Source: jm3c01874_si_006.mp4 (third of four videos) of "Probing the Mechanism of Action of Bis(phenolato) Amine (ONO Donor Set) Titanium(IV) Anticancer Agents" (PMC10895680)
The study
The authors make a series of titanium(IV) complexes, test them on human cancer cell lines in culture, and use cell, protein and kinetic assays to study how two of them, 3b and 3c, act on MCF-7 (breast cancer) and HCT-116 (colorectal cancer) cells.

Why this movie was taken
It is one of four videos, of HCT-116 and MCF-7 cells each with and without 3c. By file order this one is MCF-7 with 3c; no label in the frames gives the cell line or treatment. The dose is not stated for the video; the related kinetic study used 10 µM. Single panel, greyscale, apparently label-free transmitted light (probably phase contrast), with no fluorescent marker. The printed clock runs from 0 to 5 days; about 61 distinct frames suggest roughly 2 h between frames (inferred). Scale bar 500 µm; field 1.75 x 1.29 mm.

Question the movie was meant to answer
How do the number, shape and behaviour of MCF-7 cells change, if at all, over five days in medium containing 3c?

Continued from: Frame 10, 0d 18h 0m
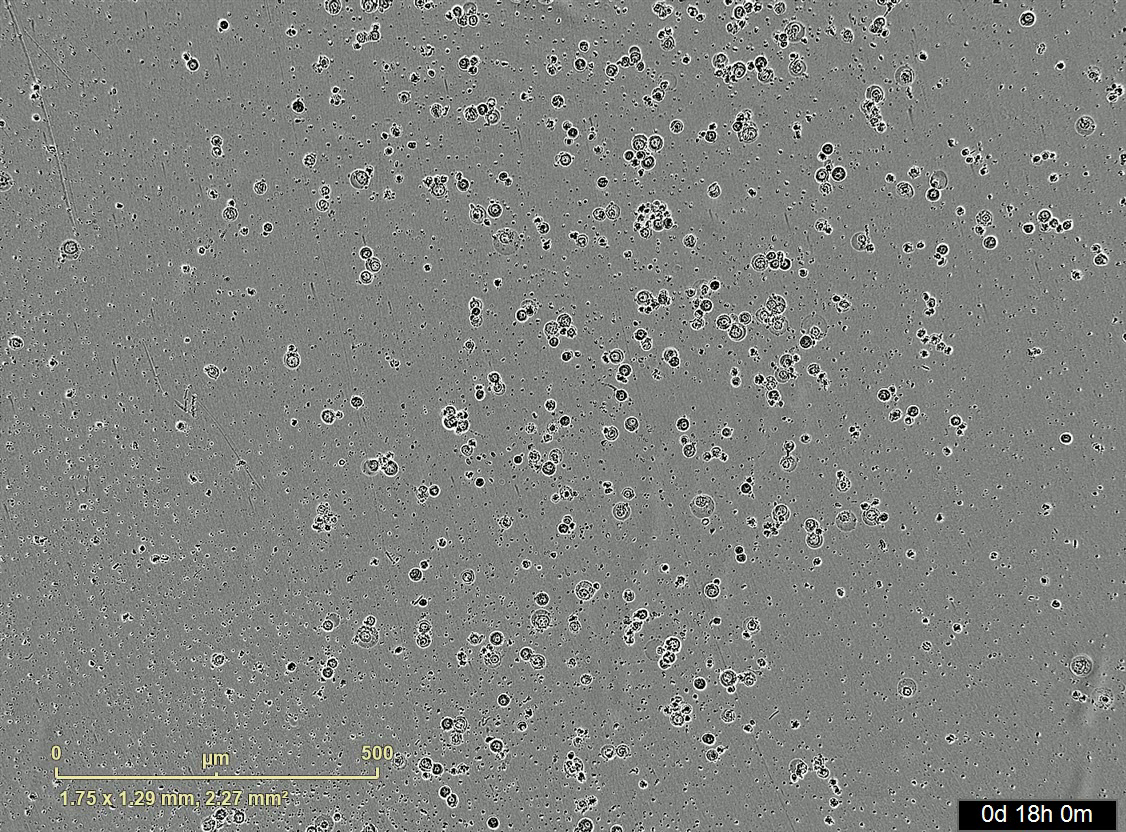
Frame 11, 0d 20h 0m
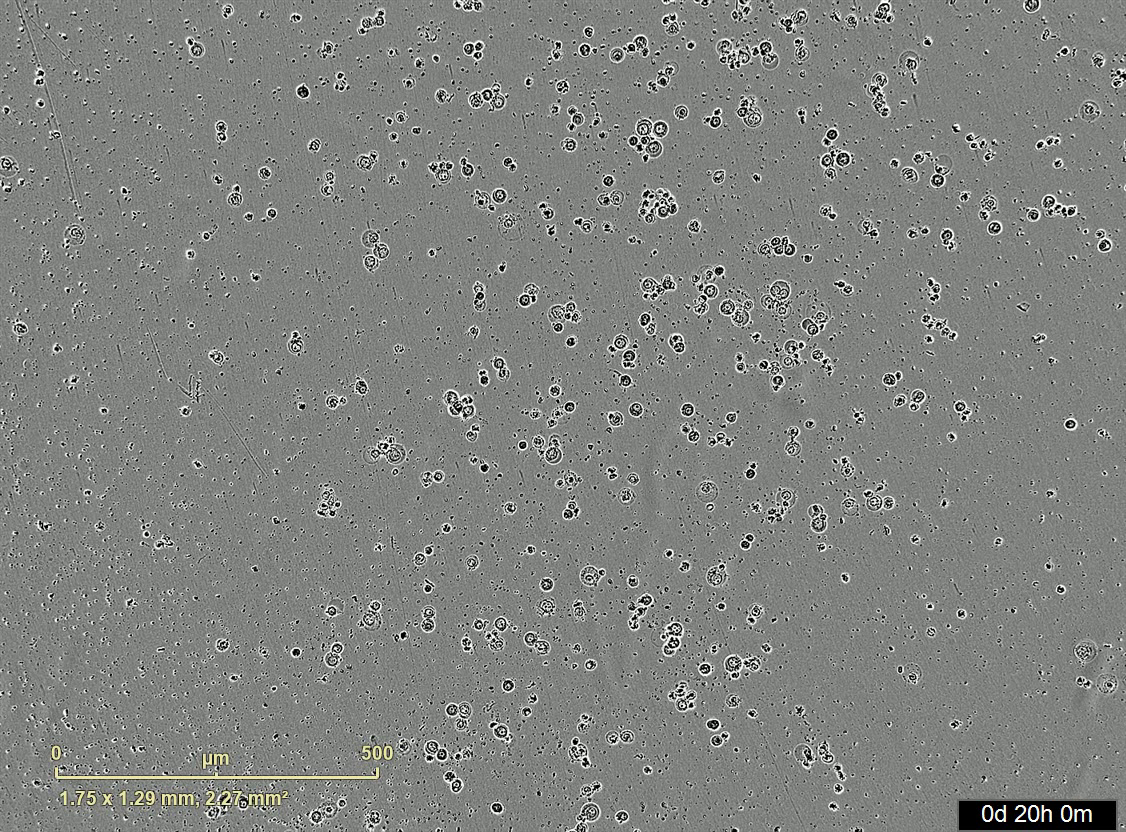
Lytic collapse continues, while compact cells keep entering the swelling stage, so death remains staggered rather than synchronised. In the row of four right of centre, the ballooned end cell has shrunk to a small granular body within 2 h while its dense partners persist, probably through membrane rupture and loss of cytosol. The large pale cell above the right half of the scale bar is giving way more slowly: its envelope is narrower than at 18 h but still surrounds the core.

Newly affected cells include the lowest member of a dense group above centre, now wider with a clear envelope, and the right-hand cell of a clump left of centre, which has ballooned since 18 h. Another compact cell, beside a pale ghost right of centre, has extruded a smooth, granule-poor bulge, probably a bleb where membrane separated from the actin cortex.

Deflation is not universal: several faint envelopes still surround or adjoin shrunken cores, so a leaky membrane can probably keep its outline. One envelope, unchanged since 18 h, holds two cores, perhaps two nuclei or overlapping cells. I see no convincing division or re-spreading.

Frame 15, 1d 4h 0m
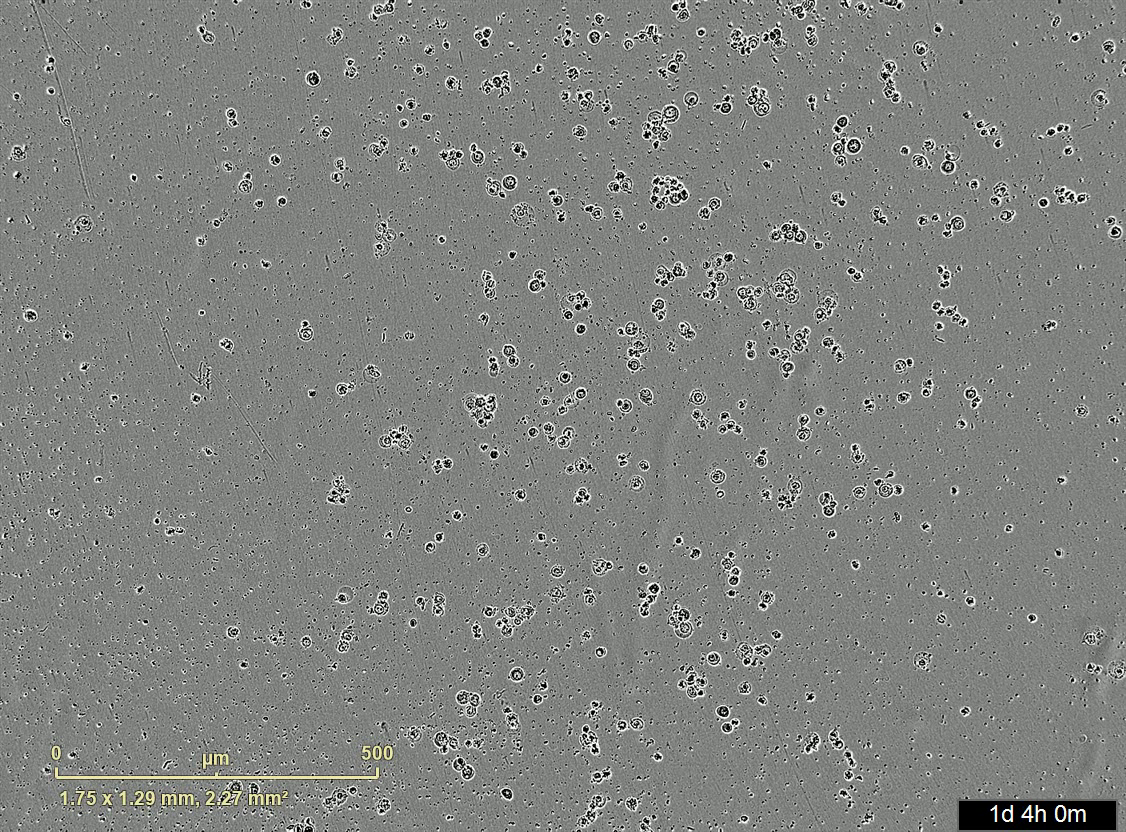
Lytic death keeps spreading from cell to cell, and these eight hours show the whole sequence in single cells. Just right of centre, a compact cell at 20 h, about 16 µm across, was widening by 22 h, carried a 25 µm envelope around its granular core at 1d 0h and 1d 2h, and had deflated by now. In the lower middle, another compact cell swelled at 1d 0h and had shrunk to a paler remnant by 1d 4h. Water influx through failing ion control, then membrane rupture and loss of soluble contents, would explain both phases.

The swollen stage varies in length: a large pale cell nearby had held its outline since about 14 h, some twelve hours, before collapsing after 1d 2h, probably because membrane and cortex fail at different rates. The envelope around two cores has begun to shrink but has not been lost, and no separate daughters have emerged.

New cells are still entering: the lowest member of a stacked group has become wide and pale. A clump left of centre slid nearly 30 µm onto a neighbouring doublet between 1d 2h and 1d 4h, largely as a unit, which fits weakened adhesion rather than crawling. Other cells remain dense, but density alone does not show viability. I see no convincing division or re-spreading to replace those lost.

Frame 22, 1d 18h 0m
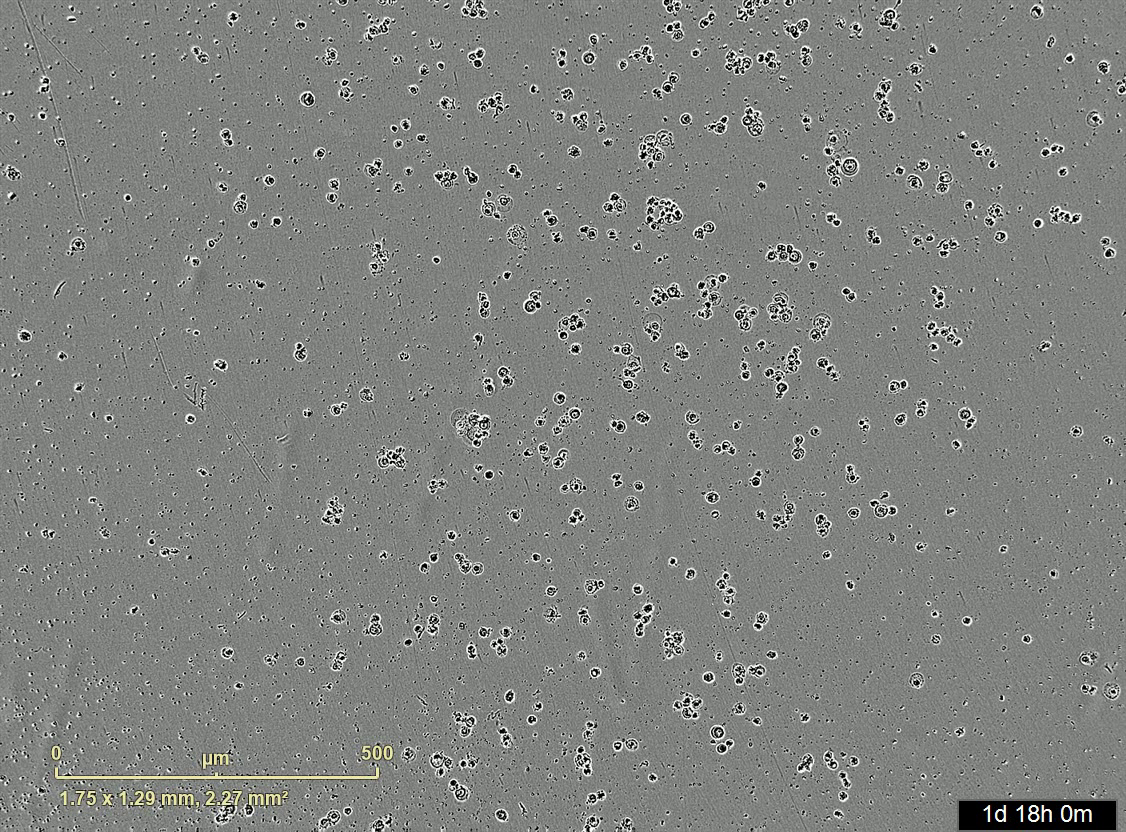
Lytic death is moving toward its end stage: deflation now outpaces new swelling, so more of the population consists of small granular remnants. The wide, pale lower member of the stacked group in the lower middle held its outline at 1d 6h and had collapsed by 1d 8h. The pale cells in a nearby row, and a ringed cell right of centre, have also shrunk. Membrane rupture and loss of soluble contents remain the likely cause.

A few cells still enter late. In the large clump left of centre, a faint envelope visible by 1d 6h broadened into a smooth blister and persists, so a weakened membrane can probably hold its shape for hours. Above centre, one cell of a small group ballooned at 1d 8h, reached about 36 µm at 1d 12h and is now slowly deflating to about 28 µm. Further up, one cell of a doublet has become a pale ghost.

Most cells keep their places, but some dead bodies are loose: in the lower middle, a newly arrived pair of remnants shifted about 80 µm within 2 h and has been lodged against a collapsed cell since 1d 12h. Such a jump of a round, process-free pair fits passive drift, not crawling, and I see no convincing re-spreading or division. Fewer new swellings probably means fewer intact cells remain rather than recovery, though some dense bodies could still be viable.

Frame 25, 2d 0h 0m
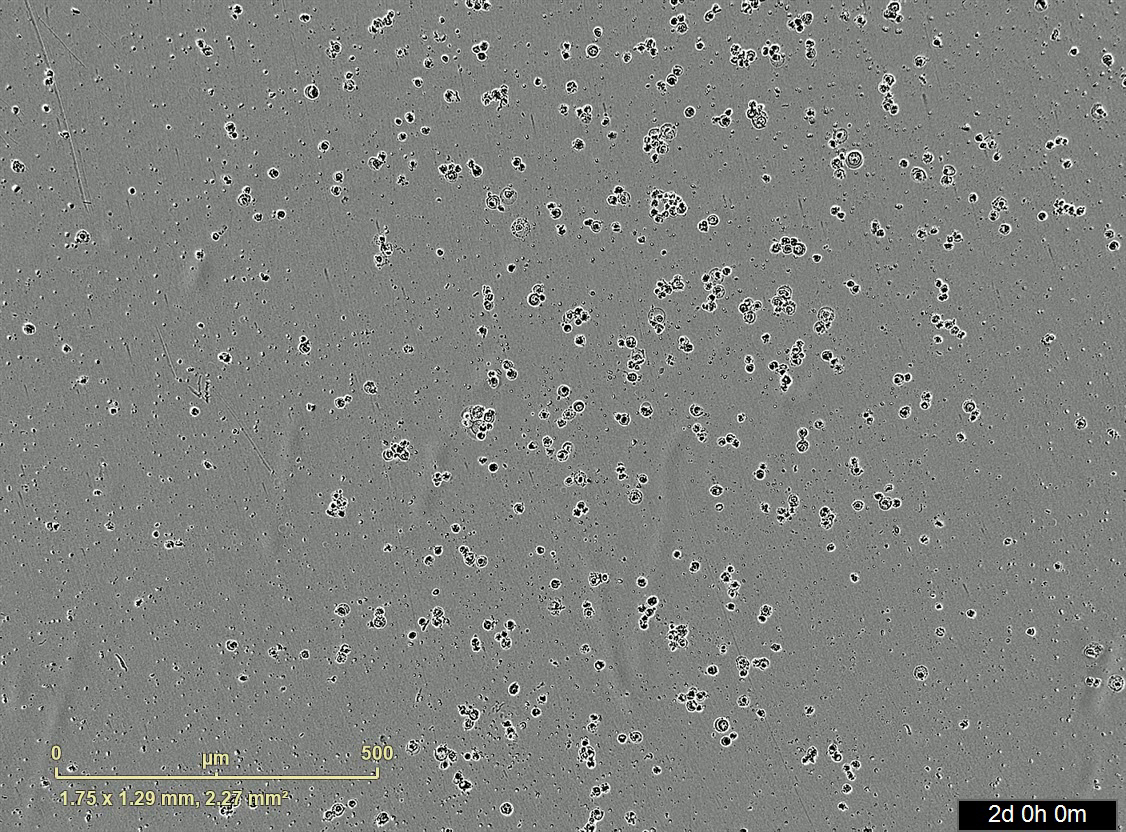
The culture has moved further into its terminal state: large envelopes are giving way, few intact cells remain to replace them, and most bodies hold their form. In the clump left of centre, the broad envelope that had persisted since about 1d 6h was shrinking by 1d 20h and is now nearly gone, leaving pale, granular bodies packed together. The envelope above centre has narrowed from about 28 to 25 µm. Both fit delayed failure of an already leaky membrane, one fairly quick and one slow.

Collapse is not universal. The pale ghost in the doublet further up keeps a wide envelope around its small dense core, and a granular ghost just below it and a ringed cell in the upper right also keep their outlines, so some weakened membranes probably survive mechanically for many hours. A cell near the bottom has become slightly wider, with a clear crescent opening beside its core, which fits a late swelling.

I see no convincing division, crawling or re-spreading. This stillness fits widespread death, but cannot show whether every compact cell is dead.

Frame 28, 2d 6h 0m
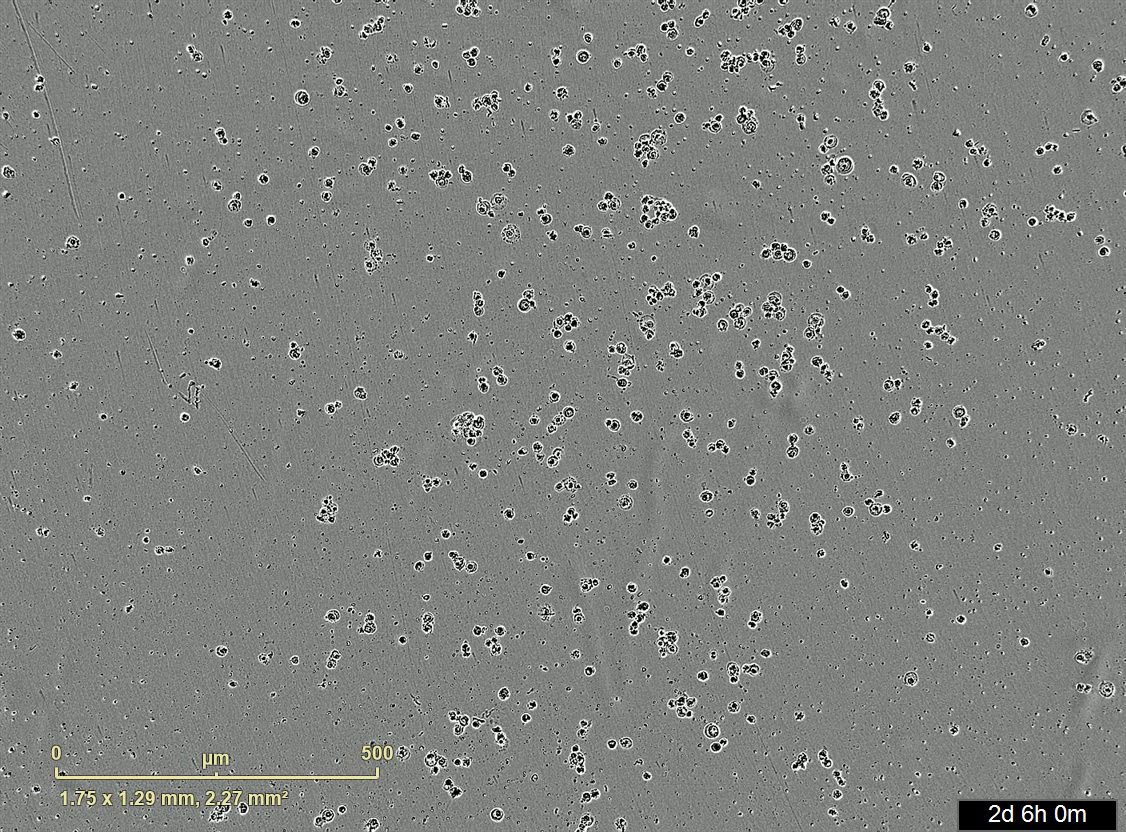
The culture has almost stopped changing, as expected if most cells have lost the ion gradients and cytoskeletal activity needed to change shape. The clearest remaining change is in the clump left of centre, where the last pale bodies broke up into a tighter, granular pack by 2d 2h and then largely held, probably as leaky membranes gave way and the residue condensed. The envelope above centre is still deflating, from about 25 to 22 µm.

Elsewhere, bodies keep their shapes and spacing, and the small displacement shared by the whole field is stage drift, not migration. The granular ghost below the upper doublet and the envelope around a nearby core both persist. Without pumps or an active cortex to restore volume, such shells probably survive as passive structures that leak slowly. The ringed cell near the bottom keeps its wider outline and clear crescent, so a few cells probably still enter the swelling stage this late.

I see no division or re-spreading. Six hours of near-stillness strengthens the case against recovery, but dormant survivors among the compact cells cannot be excluded.

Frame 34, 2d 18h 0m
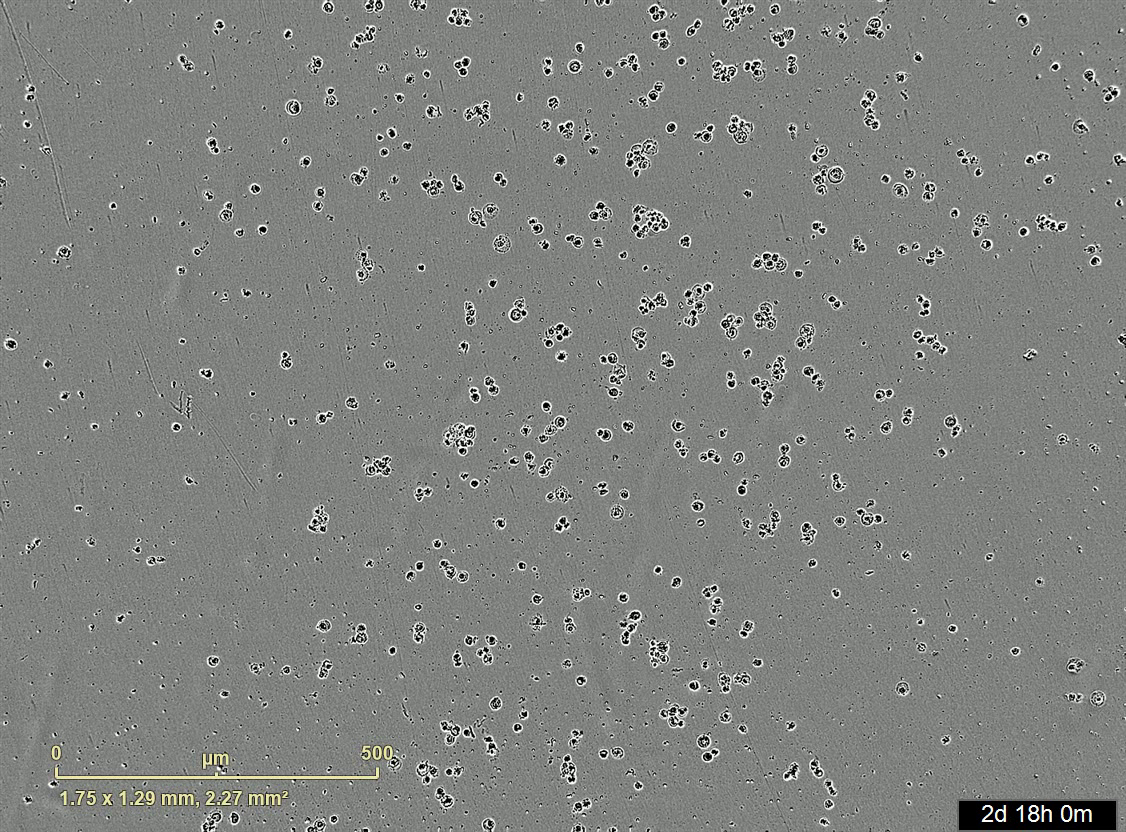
Movement and division are absent over these 12 hours, but a few leaky shells are still slowly deflating, which suggests cells without the energy or cytoskeletal activity to regulate volume. The ringed cell near the bottom has now lost the clear crescent beside its core, between about 2d 12h and 2d 18h, and fits a smaller outline, so its late swelling was followed by shrinkage. The envelope above centre has narrowed from about 22 to 16 µm and lies close around its core. The granular ghost below the upper doublet is also slightly smaller. Slow loss of contents through a permeable membrane would explain all three, in contrast to the collapse within hours seen in other cells.

The packed clump left of centre keeps its granular form with little further compaction, and the dense cells in groups right of centre keep their places relative to one another once a shift shared by the whole field is discounted. The ringed cell in the upper right also persists.

MCF-7 cells usually double within one to two days, so the lack of any visible division or re-spreading this late argues against a brief, reversible arrest. It fits lasting loss of viability, although a few dormant cells could remain.

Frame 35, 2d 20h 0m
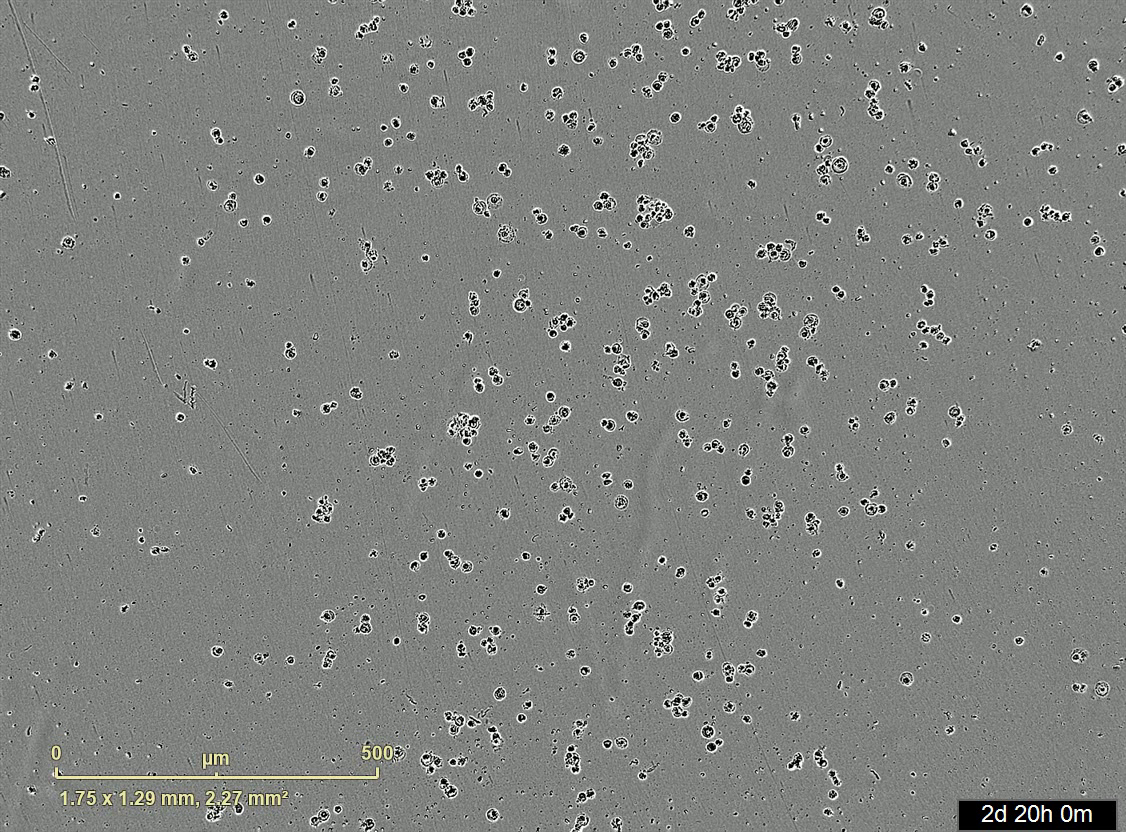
The culture remains inert: nearly every rounded body keeps its form and its place among its neighbours once the shift shared by the whole field is discounted, as expected if few or no cells still have working pumps or a contractile cortex.

The granular ghost below the upper doublet has not torn. Its rim looks beaded, but it looked much the same in sharper frames from 2d 0h to 2d 16h, and the smooth outline at 2d 18h reflects softer focus. Granules have probably settled on or condensed along a membrane shell that no longer has an active cortex. The two ringed cells of the doublet also keep their outlines. Two hours is too short to show the slow shrinkage seen in such shells over the previous half day.

A ragged fragment now lies against the outer end of a cell row right of centre, with other small pieces displaced nearby. These are probably drifting debris rather than new protrusions. I see no division or re-spreading.

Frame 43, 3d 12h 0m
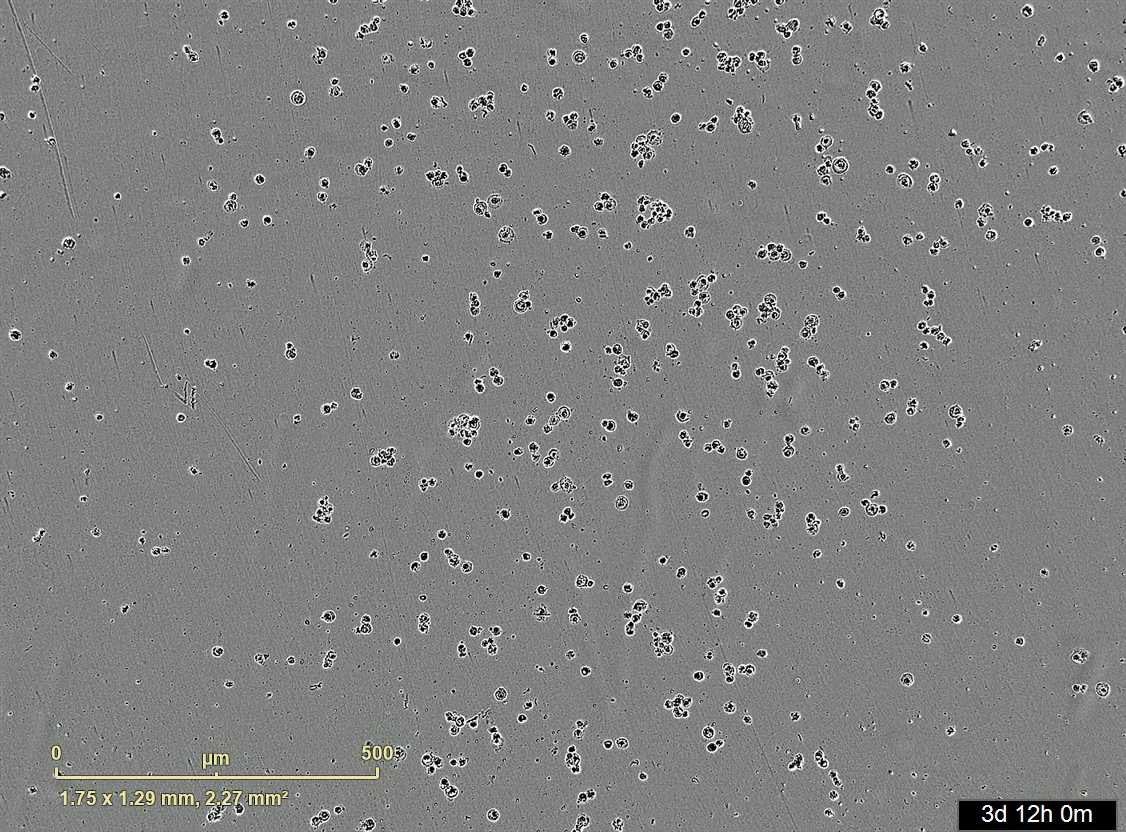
The culture stays inert for another 16 hours, as expected of dead cells that persist as passive remains. Single cells, clumps and rows keep their forms and their places relative to one another, and the two ringed cells of the upper doublet still hold their outlines. With no phagocytes expected in a single-line culture, remains like these can last for days, broken down only slowly by their own released enzymes.

The slow deflation is running out. The envelope above centre has crumpled into a small, ragged body against its core, and the formerly swollen cell near the bottom is slightly smaller again, while the granular ghost below the doublet keeps a similar outline, about 22 µm across. Fine particles between the cells look somewhat sparser, perhaps because debris has drifted off or stuck to larger bodies, although focus affects how many are seen.

No cell visibly divides, re-spreads or crawls by 3.5 days. This further weakens the case for reversible arrest, but a few dense cells could still be viable.

